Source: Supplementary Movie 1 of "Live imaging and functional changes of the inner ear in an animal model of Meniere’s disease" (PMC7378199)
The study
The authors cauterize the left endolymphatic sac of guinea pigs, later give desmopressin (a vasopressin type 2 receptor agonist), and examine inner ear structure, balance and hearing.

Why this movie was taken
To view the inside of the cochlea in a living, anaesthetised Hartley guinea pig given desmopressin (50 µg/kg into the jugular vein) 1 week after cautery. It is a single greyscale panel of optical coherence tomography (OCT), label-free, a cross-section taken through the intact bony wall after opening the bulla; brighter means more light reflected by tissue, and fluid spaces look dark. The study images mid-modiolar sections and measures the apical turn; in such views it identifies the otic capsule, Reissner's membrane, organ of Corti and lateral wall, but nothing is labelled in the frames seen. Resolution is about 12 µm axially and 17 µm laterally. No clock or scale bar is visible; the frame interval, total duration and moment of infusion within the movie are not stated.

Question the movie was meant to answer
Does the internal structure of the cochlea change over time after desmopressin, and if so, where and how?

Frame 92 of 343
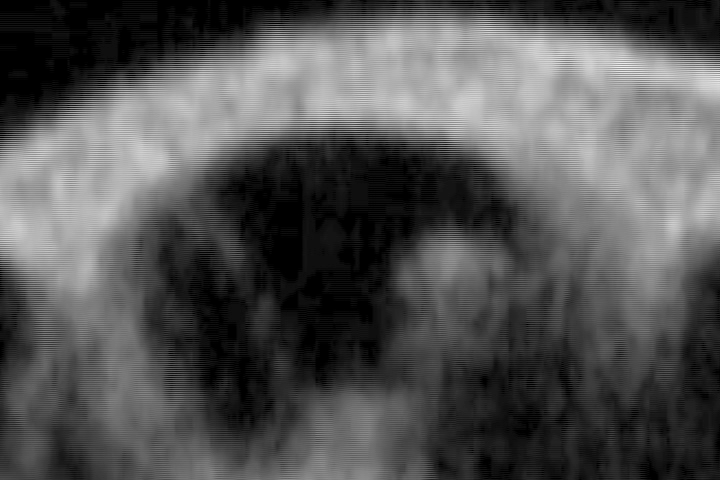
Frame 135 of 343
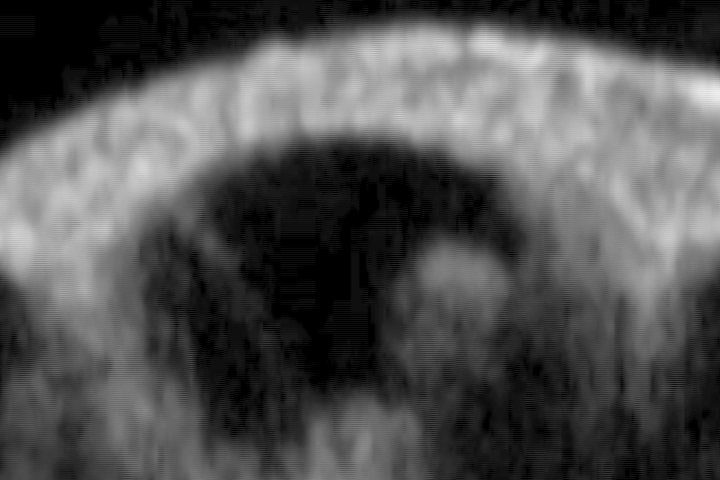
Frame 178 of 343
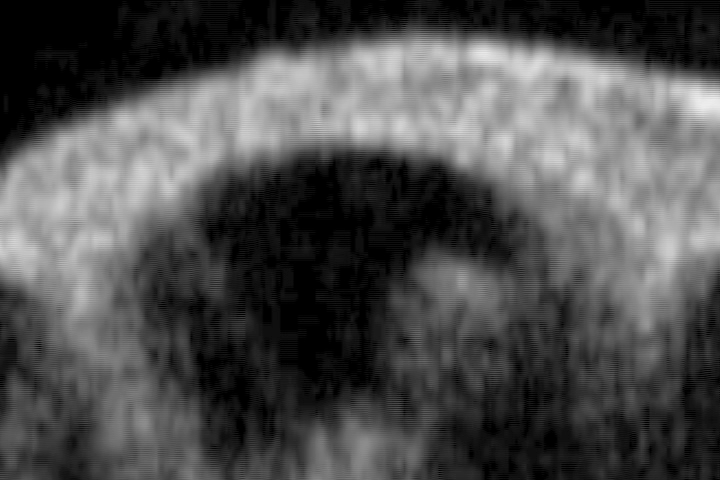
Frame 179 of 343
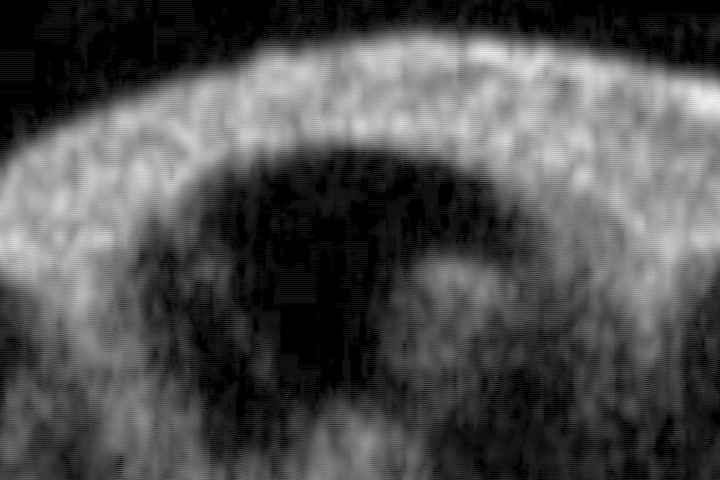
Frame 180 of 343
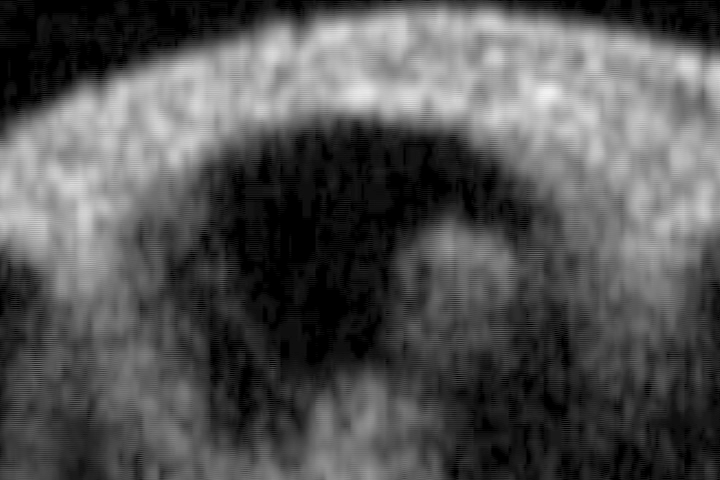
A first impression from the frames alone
Reissner's membrane moves outward in a gradually changing view, before the abrupt step at frame 180. Seen: between about frames 98 and 179 the oblique strand moves toward the presumed scala vestibuli, while the spacing from capsule to organ of Corti crest stays about the same and the bone pattern remains recognisable. Known: endolymph gain should displace this thin, compliant sheet toward perilymph while bone stays fixed. Inference: this is the cleanest evidence in the movie for endolymph gain, because it does not rest on the new slice at frame 180 or on the later loss of the strand. A slow tilt or elevational drift of the section remains possible, because whole-cochlea drift occurs in the same interval and the strand is often faint.

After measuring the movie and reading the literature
Cochlear membrane slowly bulges outward after desmopressin
With the bone held still in the computer, a thin membrane inside one guinea pig's cochlea drifts outward while its surroundings nearly stay put, as expected if the inner fluid chamber is swelling, which the authors already show, although a slow slide of the image plane is not excluded.

Three tests that the claim needs cannot be run: there is no volume scan, no vehicle-treated OCT time series and no clock. One new test also cuts against it: the bone pattern changes progressively through the movie and its main component tracks membrane position (rho -0.94). The conclusion is therefore limited to one cochlea in one movie.

Reissner's membrane is the thin sheet between endolymph-filled scala media and perilymph-filled scala vestibuli. Extra endolymph should bow it toward scala vestibuli while bone stays fixed. The first reader saw this between frames 98 and 179, before an obvious change of view at frame 180.

The movement is real. After alignment on the bony arch, the strand moves outward by 13.4 pixels, in 4 of 4 height bands and 9 of 9 rows with a second tracker. Bone, outer wall, modiolus and organ of Corti stay within about 3 pixels. Frame 98 is not an onset: slower net outward motion precedes it, with a small inward step near frame 65.

Is it swelling, or a sliding section? The section change at frame 180 moves the strand by up to 20-25 pixels at some rows, so geometry can produce such an offset. Three results favour swelling. A model fitted to bone pattern before frame 98 predicts about 1.3 pixels, not 13.4. At matched time lag and matched bone change, late pairs move more than early ones in all 5 adequately filled comparisons, though pairs overlap, and at the smallest bone change (unmatched for lag) there is no difference. In the new section the strand continues outward; its outer wall shifts after frame 244, but the stable part, frames 201-240, still gives -16.6 +/- 5.2 pixels per 100 frames, with 1 of 3 bands clear alone. I put distension at about 80% and dominant section drift at about 17%. Outward displacement is seen; volume gain, desmopressin as cause and any water-channel mechanism are untested here.

The paper already reports it. Its text cites this movie for developing hydrops, Fig. 3 marks the distended membrane and Fig. 4 plots a gradual area rise. Outward bowing on live OCT, with stable controls, is also known in noise-exposed mice (PMC8602199). What remains is a technical caution: the step at frame 180 includes a section change, so this movie does not itself show the 'abrupt distention' in the Discussion. Nystagmus and imbalance start around 10-16 min, but in other animals with a different dose and route, so timing cannot be compared.

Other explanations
(1) Slow tilt or sliding of the section contributing most of the shift, about 17%. For: progressive bone-pattern change tracking membrane position; the frame-180 section change moves the strand by up to 20-25 px. Against: the early-fitted bone model predicts about a tenth of the shift; other soft edges hold; motion resumes at a similar rate in another section. A drift in a new direction could defeat the early-fitted model. Some contribution from drift is likely. (2) In-plane motion or registration error, about 1%: control edges hold to 1-3 px before frame 176. (3) Fading strand or tracker bias, about 2%: two trackers and kymographs agree. Separate from these, anaesthesia, the opened bulla or infusion volume could cause true distension without the V2 receptor; the movie cannot tell.

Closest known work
PMC7378199 (opened): same movie, same conclusion; lacks the registration, control-edge and plane checks. PMC8602199 (opened, passages): live OCT of the mouse apical turn, outward bowing of Reissner's membrane in the hours after noise, with unexposed controls unchanged; same read-out and direction, different trigger and species. PMC10165185 (not opened, abstract): desmopressin for 7 or 14 days in guinea pigs. PMC4081528 (opened, passages): water-permeability model, background. Left as new: only a technical check of one movie.

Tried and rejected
Whole-cochlea drift as the cause: rejected by registration and control edges. Bone-pattern change as the full cause: weakened, not rejected; strong correlation, but the early-fitted model predicts too little. Frame 98 as an onset: rejected. My earlier use of all frames 181-264 as a clean repeat: narrowed to 201-240, because the outer-wall control moves after 244. My earlier matched-decorrelation comparison without matched lag: replaced. Consecutive repeated frames: none. Fixed-threshold edge tracing: unstable, not relied on. Frames after 275: not measured; view changed and the fit failed at frame 277.

